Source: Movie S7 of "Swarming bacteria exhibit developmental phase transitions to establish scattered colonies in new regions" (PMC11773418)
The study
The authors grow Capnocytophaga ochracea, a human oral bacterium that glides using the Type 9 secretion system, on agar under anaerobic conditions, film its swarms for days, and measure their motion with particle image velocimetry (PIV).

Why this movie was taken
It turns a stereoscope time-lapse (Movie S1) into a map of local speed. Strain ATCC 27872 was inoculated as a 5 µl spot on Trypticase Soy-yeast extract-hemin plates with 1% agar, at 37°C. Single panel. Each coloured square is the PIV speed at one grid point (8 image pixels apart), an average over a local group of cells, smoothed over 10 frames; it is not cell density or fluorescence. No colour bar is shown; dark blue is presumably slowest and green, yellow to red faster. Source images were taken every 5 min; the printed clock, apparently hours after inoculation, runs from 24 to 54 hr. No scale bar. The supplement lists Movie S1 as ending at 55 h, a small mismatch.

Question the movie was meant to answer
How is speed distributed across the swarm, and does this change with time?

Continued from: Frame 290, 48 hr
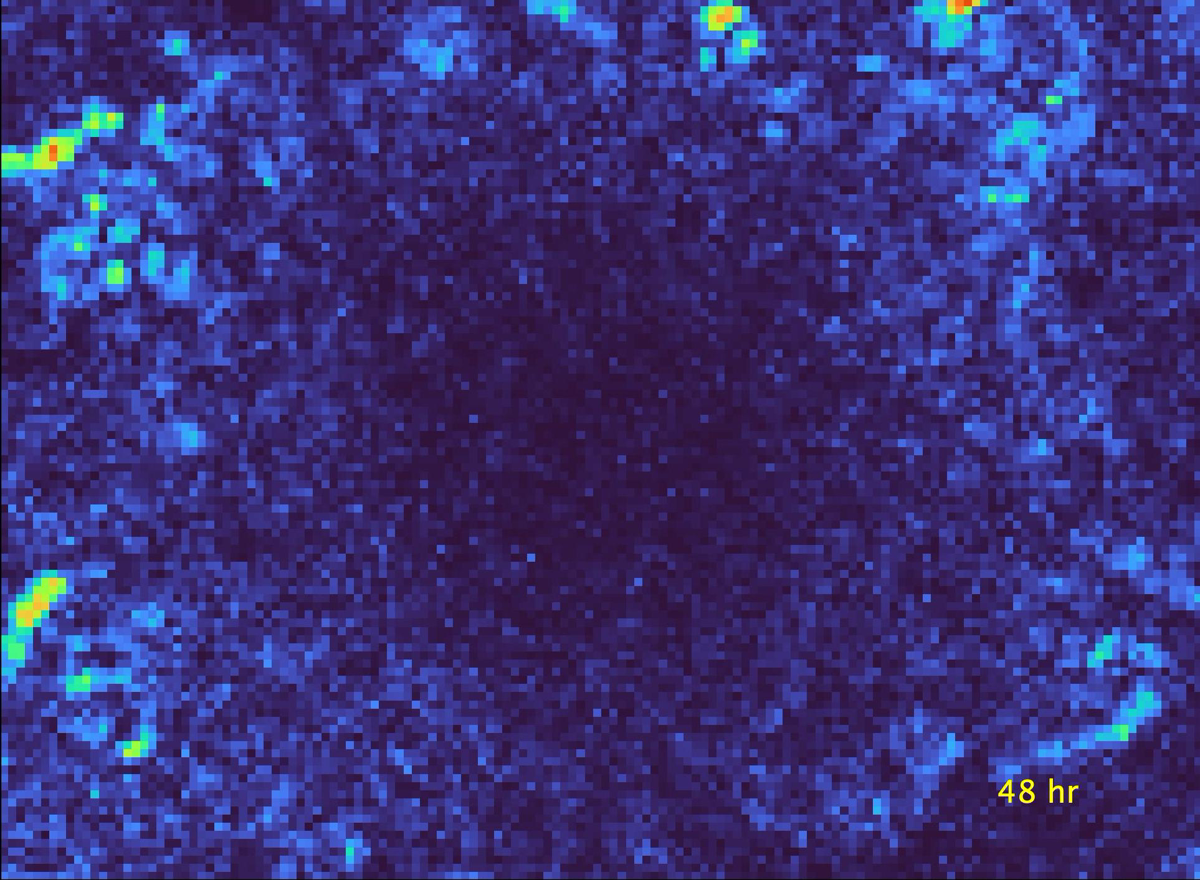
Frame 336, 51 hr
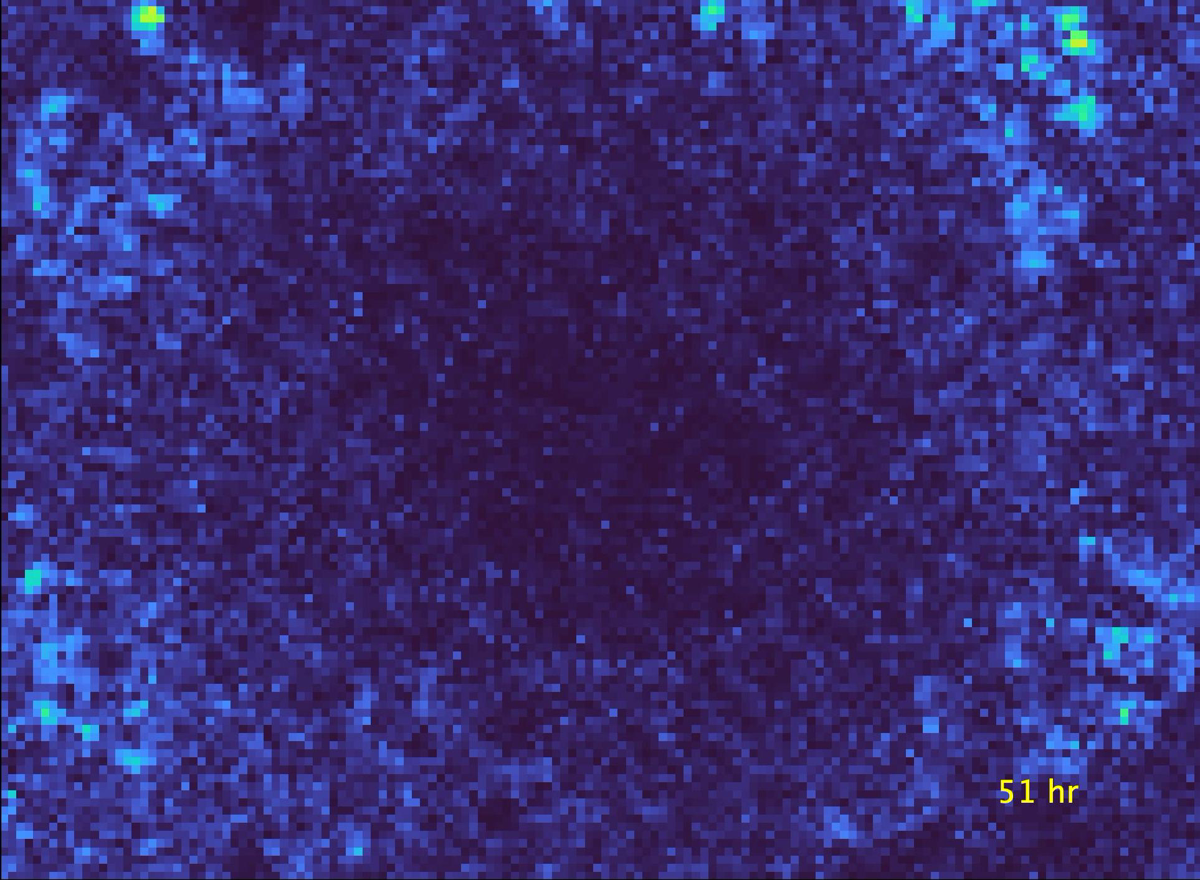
Fast, cohesive gliding is disappearing from view as leading groups leave the field and those behind slow. One outlying patch shifts gradually outward over about three hours, but unevenly: it speeds up to about 49 hours, slows near 50-51 and recovers, so some cells at the front can still spread. The long streak beside the old arch drops sharply by about 49 hours, its remnant lingering at the field edge. The streak on the same side but farther along stays fast until about 49 hours, then weakens as it shifts out of view. Exit and true slowing cannot be fully separated here.

Behind the first streak, slower cells form two adjoining loops by about 49-50 hours, which blur by 51. In the companion time-lapse, cells in this area have gathered into compact bright clumps that hold their places, so the loops are probably the last slow edges of stalling lobes. Circulating cells are not excluded. The hooked band across the colony likewise rounds into a partial loop, then fragments. Loops recur where groups lose speed, probably through crowding or nutrient loss. The old colony stays quiet, with no sign of reactivation.

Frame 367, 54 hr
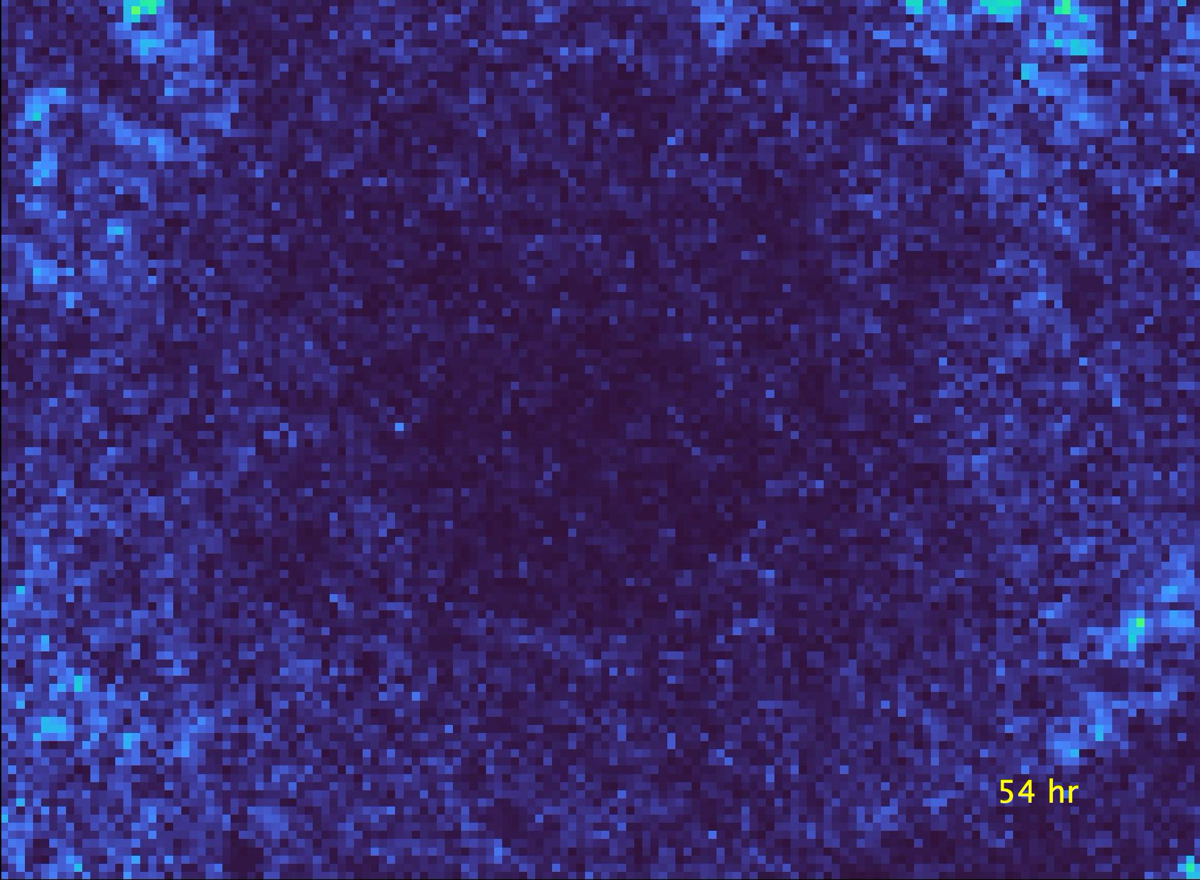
The swarm ends the movie with its remaining fast gliding confined to the outer margins, around an interior where coherent motion is scarcely detectable. The quickest cluster at the field edge speeds up near 52 hours and holds until about 53, then weakens and shifts against the edge. The decline in view was therefore not steady, and some cells probably carry their speed out of the field.

On the same side, farther along the front, scattered patches draw together by about 52 hours into an oblique band. One peak then stays nearly in place while its speed persists, and two strands remain at 54 hours. This may be a slowly moving lobe edge, with cells shifting locally. Across the colony, a short inward-pointing streak forms and fades within about two hours, and the looped mesh weakens into short arcs.

Overall, speed peaks outside the colony and moves outward unevenly. In the companion time-lapse, bright strands and clumps of cells stay fixed behind the moving zone, so cells remain there but stop shifting, probably because they become crowded or starved.

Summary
*Capnocytophaga ochracea* has no flagella. In related bacteria, adhesins exported by the Type 9 secretion system travel along the cell surface and pull the cell over the agar, and cells in contact can glide as groups. At 24 hr the dense colony has a quiet centre and a belt spreading outward at moderate speed, with fast, separate groups just outside. By 30 hr most of the belt has slowed, and by about 36 hr its rim is lost in the speckle. Meanwhile the fast zone moves outward fairly steadily, from about 1.4 colony radii at 24 hr to 2.6 at 33 hr and 3.6 at 44 hr, while the colony itself widens only about 12%. Within that zone, groups lengthen into streaks, arcs and rings. Companion vectors show that the main ones move mostly broadside or widen, so they are probably the edges of spreading lobes. Some stall and leave fixed strands or clumps of cells behind. By 48 hr leading groups reach the field edge, and by 54 hr only weaker margin activity remains in view. Cells left behind probably become crowded or starved, but the map shows neither density nor nutrients.

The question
Speed is very uneven. At 24 hr the centre is slow, the belt intermediate and the small groups beyond it fastest. The pattern changes with time: by 30 hr the belt has faded and the fast groups lie at about 2.2 colony radii, fastest on one flank; at 40 hr fast patches and arcs surround a broad slow interior; at 48 and 54 hr activity is confined mainly to the margins. The area in fast motion peaks at about 38-42 hr, then falls by more than half by 48 hr. The movie answers clearly for this relative pattern within the field, but only partly for the whole swarm. Fast groups leave the view from about 35-36 hr, so later slowing is uncertain. Without a colour bar or scale, actual speeds cannot be read, and five-minute images follow groups and ridges, not single gliding cells.

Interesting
First, the streaks and rings are not obvious streams or vortices. The longest streaks move 70-85 degrees to their own length for much of 28-38 hr, and the clearest rings (27, 38 and 44 hr) widen. I am confident that these edges move outward from each patch's middle. Whether cells also circulate inside, as in *C. gingivalis* (PMC10434198), is open; later loops are less clear. Filming labelled single cells every few seconds would settle it.

Second, one flank holds the fastest groups from about 27 to 36 hr, then loses its lead. Local moisture or cell supply might explain this, but chance is possible; my confidence in a local cause is low. Rotated replicate plates, moisture control and labelled cells would test it.

Third, the slow zone spreads well beyond the old colony by 48-54 hr. Strong, bright texture there hardly changes over an hour in the companion time-lapse, so the lawn really is stationary as a mass, and poor tracking is unlikely; confidence is high for that, low for the cause. Such texture also makes tracking less noisy, which probably explains why the zone reads lower than the outer speckle. Single-cell imaging, viability staining and moving interior cells to fresh agar would show whether they are immobile, dead or able to glide again.

